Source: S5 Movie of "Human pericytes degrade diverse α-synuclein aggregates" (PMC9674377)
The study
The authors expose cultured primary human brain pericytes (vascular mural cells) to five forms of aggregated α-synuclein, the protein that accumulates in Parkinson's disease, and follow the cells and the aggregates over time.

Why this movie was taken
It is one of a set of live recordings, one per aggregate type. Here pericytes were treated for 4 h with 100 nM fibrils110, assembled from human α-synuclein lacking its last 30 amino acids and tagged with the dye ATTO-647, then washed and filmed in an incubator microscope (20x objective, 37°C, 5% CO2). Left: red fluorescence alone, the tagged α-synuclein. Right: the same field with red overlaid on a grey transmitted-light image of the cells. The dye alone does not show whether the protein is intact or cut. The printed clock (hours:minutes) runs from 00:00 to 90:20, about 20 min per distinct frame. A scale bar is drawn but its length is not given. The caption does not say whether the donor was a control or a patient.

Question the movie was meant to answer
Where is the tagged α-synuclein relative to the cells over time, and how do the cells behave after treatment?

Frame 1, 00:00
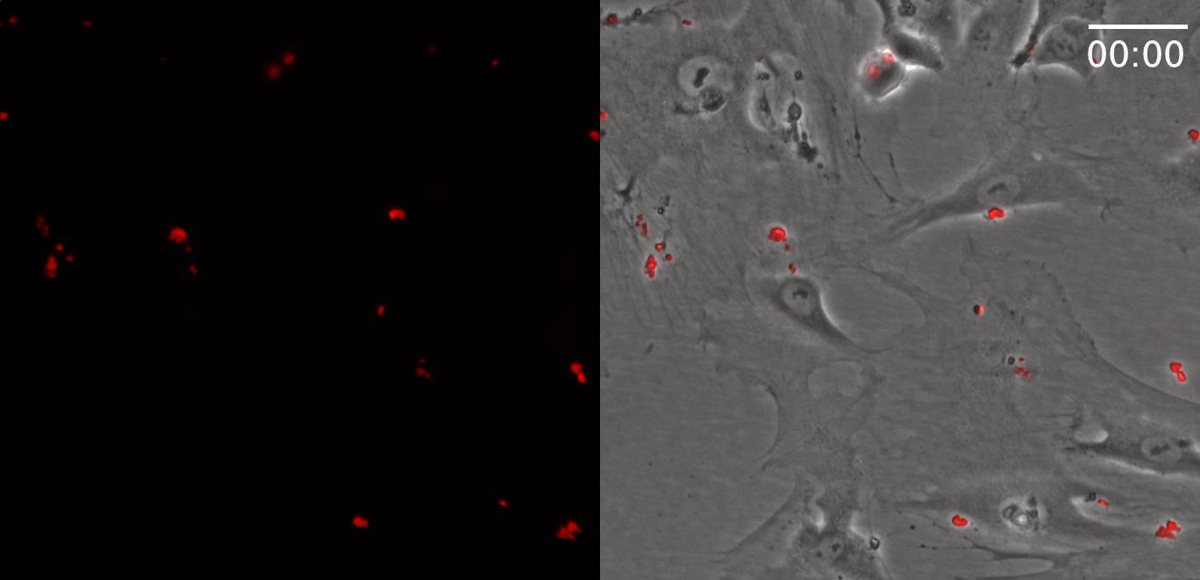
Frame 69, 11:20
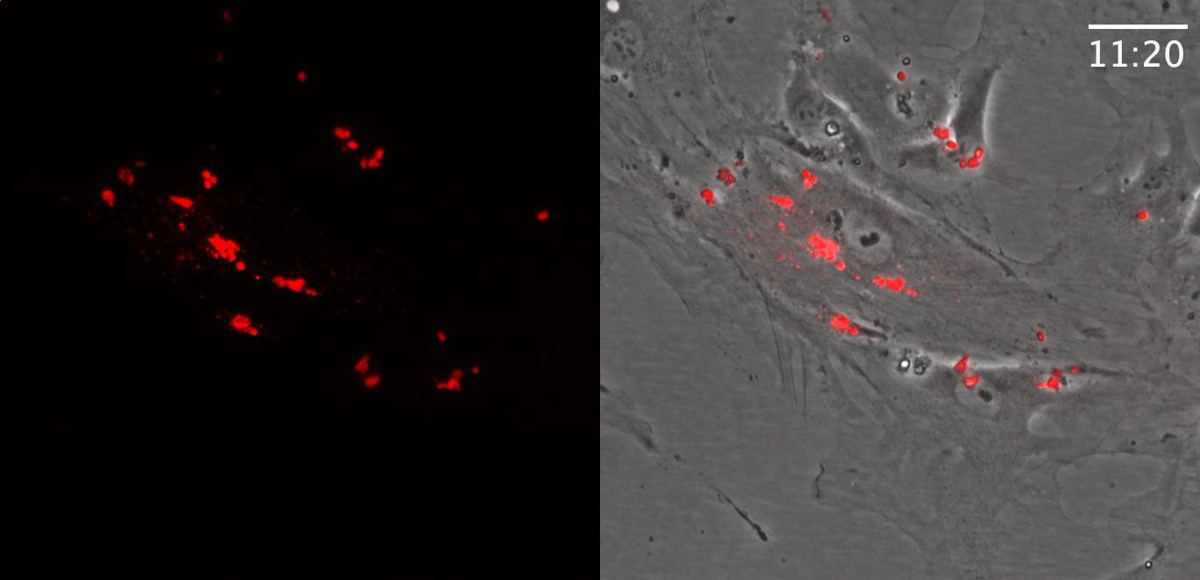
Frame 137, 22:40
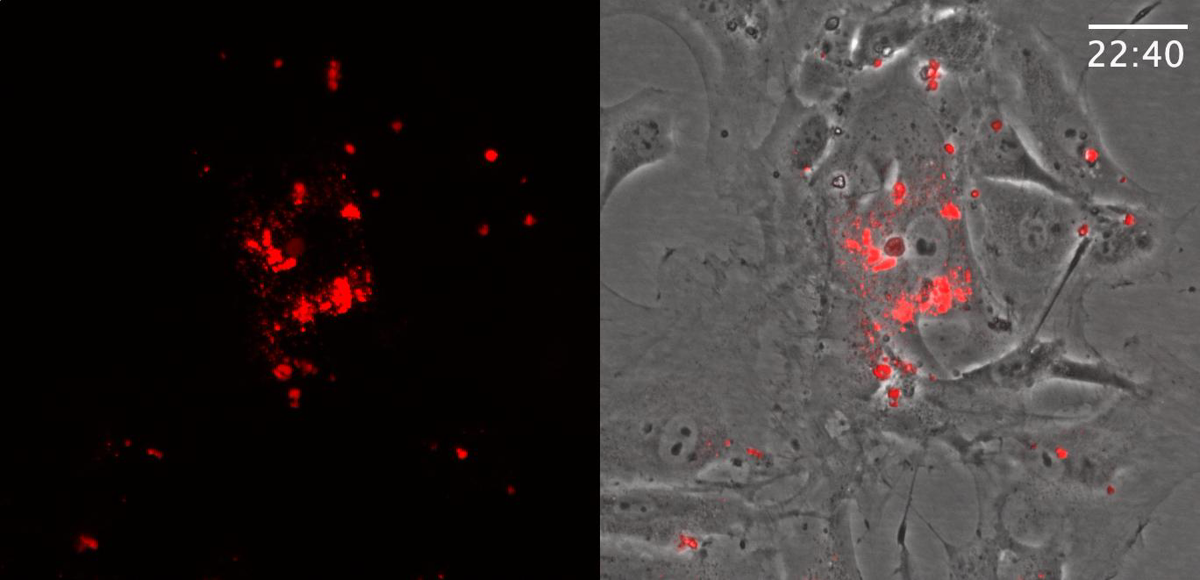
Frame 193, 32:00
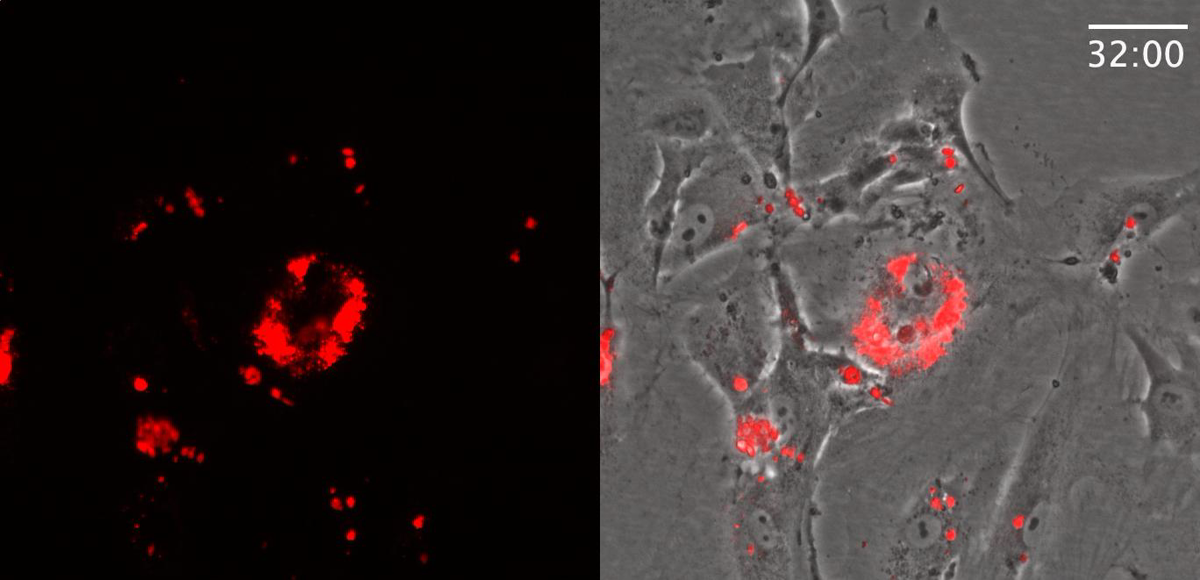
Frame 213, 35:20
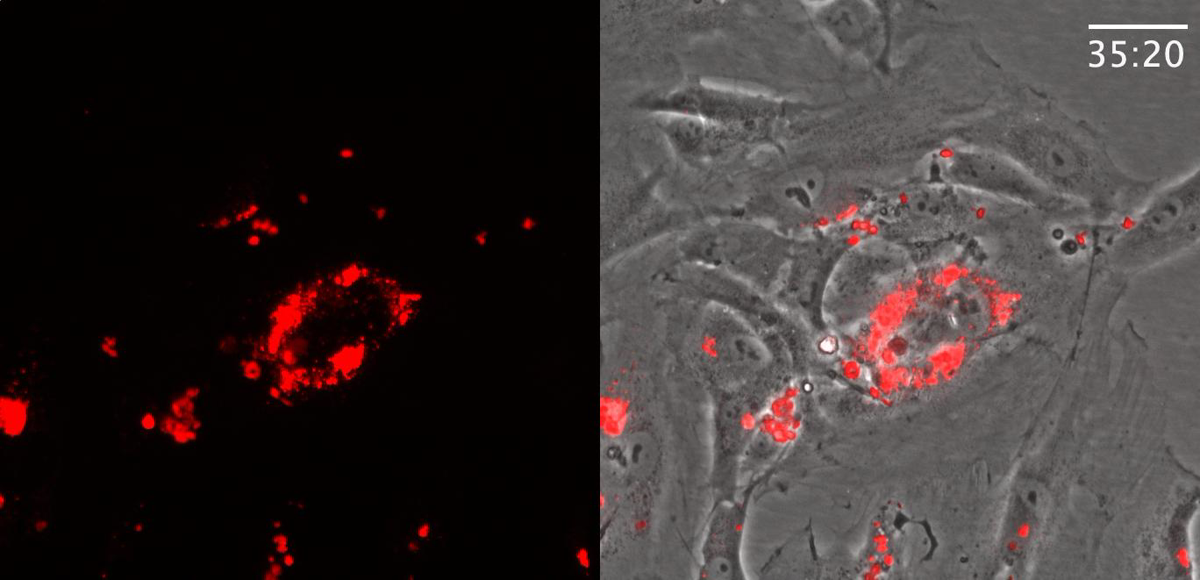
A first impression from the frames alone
One pericyte turns coarse clumps into a fine-punctate pool and brightens severalfold after fibrils were washed out. Seen: faint puncta appear near the nucleus from about 05:00, are numerous by 11:20 and dense by 22:40. Signal over this cell rises at least 2.5-fold from 11:20 to 22:40 (a floor, because it saturates), while two isolated spots gain less than a quarter. Most neighbours keep compact clumps. Incoming clumps supply part of the rise. Inference: intracellular unpacking or partial digestion dequenches closely packed dye, so brightness would report processing rather than amount. If so, rising signal could be misread as uptake and falling signal as clearance.

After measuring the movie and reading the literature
A protein clump brightens when a pericyte takes it
In one film, a single brain pericyte collected dye-tagged alpha-synuclein clumps, and one clump whose signal had been steady for hours roughly doubled in displayed brightness within about 40 minutes of joining that cell; the cause was not tested.

The cause proposed by the first reader, unpacking that relieves dye self-quenching, is untested: the film has no lifetime, inhibitor, linear exposure or optical sections. The effect was also not established at clump level in any of five other films.

What is seen concerns one large flat pericyte in the fibrils110 film. It gathers red clumps while fine puncta accumulate around its nucleus, from 13 detected at frame 31 to about 160 at frame 95, then level (views). The headline 2.5-fold brightening is 1.9-fold in my measurement. It pauses when few clumps arrive and resumes when more enter, so arrivals are the main source. Clumps persist rather than visibly turning into puncta.

I followed five clump groups as they neared or joined this cell. Three gained at least 1.5-fold, one gained 1.4-fold and one did not change before merging. Only one, clump A, is clean. After hours at 42-44k it tightened with no change in signal, dark granules moved away, and it rose to 100k within about 40 minutes with no visible clump joining. The rest of the field dimmed meanwhile, so display gain is not the cause. Group B brightened as its own pieces fused, and C rose gradually. Among undisturbed clumps of similar size, none of 46 tracks rose 1.5-fold; but that tracker breaks at contact and missed A itself, and six small tracks did jump.

Relief of self-quenching is my leading cause for A, at about 35-40%. A height change bringing the clump into focus is the strongest rival, although signal held constant while sharpness fell. Masking by granules or another change in dye surroundings also remains possible. The clipped black level inflates the fold; a large hidden offset would leave about 1.4.

The source paper describes uptake, cleavage and slow loss of antibody-labelled aggregates. Its Fig 4 also plots, without comment, fibrils110 aggregates becoming slightly more numerous and smaller over the first day. That fits fragmentation, and it means this part is not new. I found no plot or discussion of live brightness per clump there, and no direct match in my searches.

What remains new is narrow: one timed brightness step in one cell, and a caution that dye signal may report processing as well as amount. Lifetime imaging of many captures, with and without lysosomal inhibitors, would decide.

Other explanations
1. Arrival of more clumps. Main source of the whole-cell rise (flat when few arrive), about 75%. For A alone about 10%: none visible at frames 33-39.
2. Focus or height change as the clump settles onto the flat cell. For: shape, halo and sharpness change at frames 31-34; clipped black level; single plane. Against: A's bodies are resolved before the step, the sum is constant while sharpness falls (0.304 to 0.239), and the step lags by 2-4 frames. About 25%; not excluded.
3. Display gain or auto-contrast. Against: rest of field falls while A doubles; fixed spot 12.9k to 18.7k over the film apart from one 32k reading when a second spot entered its box. Under 5%.
4. Loss of dark granules that mask or quench the red. For: they separate just before the brightening. Against: phase-dark need not mean absorbing. About 10%.
5. Another change in dye surroundings (pH, membrane, redox) without unpacking. About 15%.
6. Recruitment of sub-threshold fibrils. Against: the gain of about 55k at frames 33-37 exceeds the whole non-clump signal in the cell mask then (15k-43k). About 5%.

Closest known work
Nearest opened: PMC9674377 (source). Same: same fibrils and cells, uptake, cleavage, and (Fig 4) slightly more and smaller fibrils110 aggregates in the first day. What is left as new: the timed brightness step of one clump on joining one pericyte, and the warning about reading dye intensity as amount.
PMC12758206 (opened by keyword): alpha-synuclein fibrils truncated in neurons and rapidly degraded in glia, using Alexa-488 fibrils; no quenching or time-lapse passage returned.
PMC12997214 (opened by keyword): microglia partly digest dye-labelled amyloid-beta outside the cell; no quenching passage returned. An analogy for digestion at contact.
PMC13760137 (opened by keyword, no match): review of glial handling.
Abstract only: PMC3446396 (near-infrared antibodies activated at their target, the same optical idea), PMC7895399 (packed dyes self-quench), PMC5719970, PMC5193351 and PMC11855147 (transfer or pericyte degradation of alpha-synuclein).

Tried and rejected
The 2.5-fold whole-cell rise as evidence of dequenching: measured 1.9-fold and tied to arrivals. Conversion of clumps into puncta: clumps persist, so not seen. Display gain: rejected. Saturation as cause: few pixels. Automated tracking as a search for captures: it breaks at contact and missed clump A, so it serves only as a baseline. Small tracks do jump without a known capture: 6 of 122 exceed 1.5-fold, all starting below 10k. Whole-field red as a repeat: confounded, and S3 goes the other way. Two dim rings (39k to 62k) and a clump group in another cell (199k to about 260k, 1.3-fold) rose, but puncta or edge entries were not excluded, so they are not counted. Clumps F (1.06-fold) and E (1.4-fold) count against a general rule. Literature searches found no direct match.

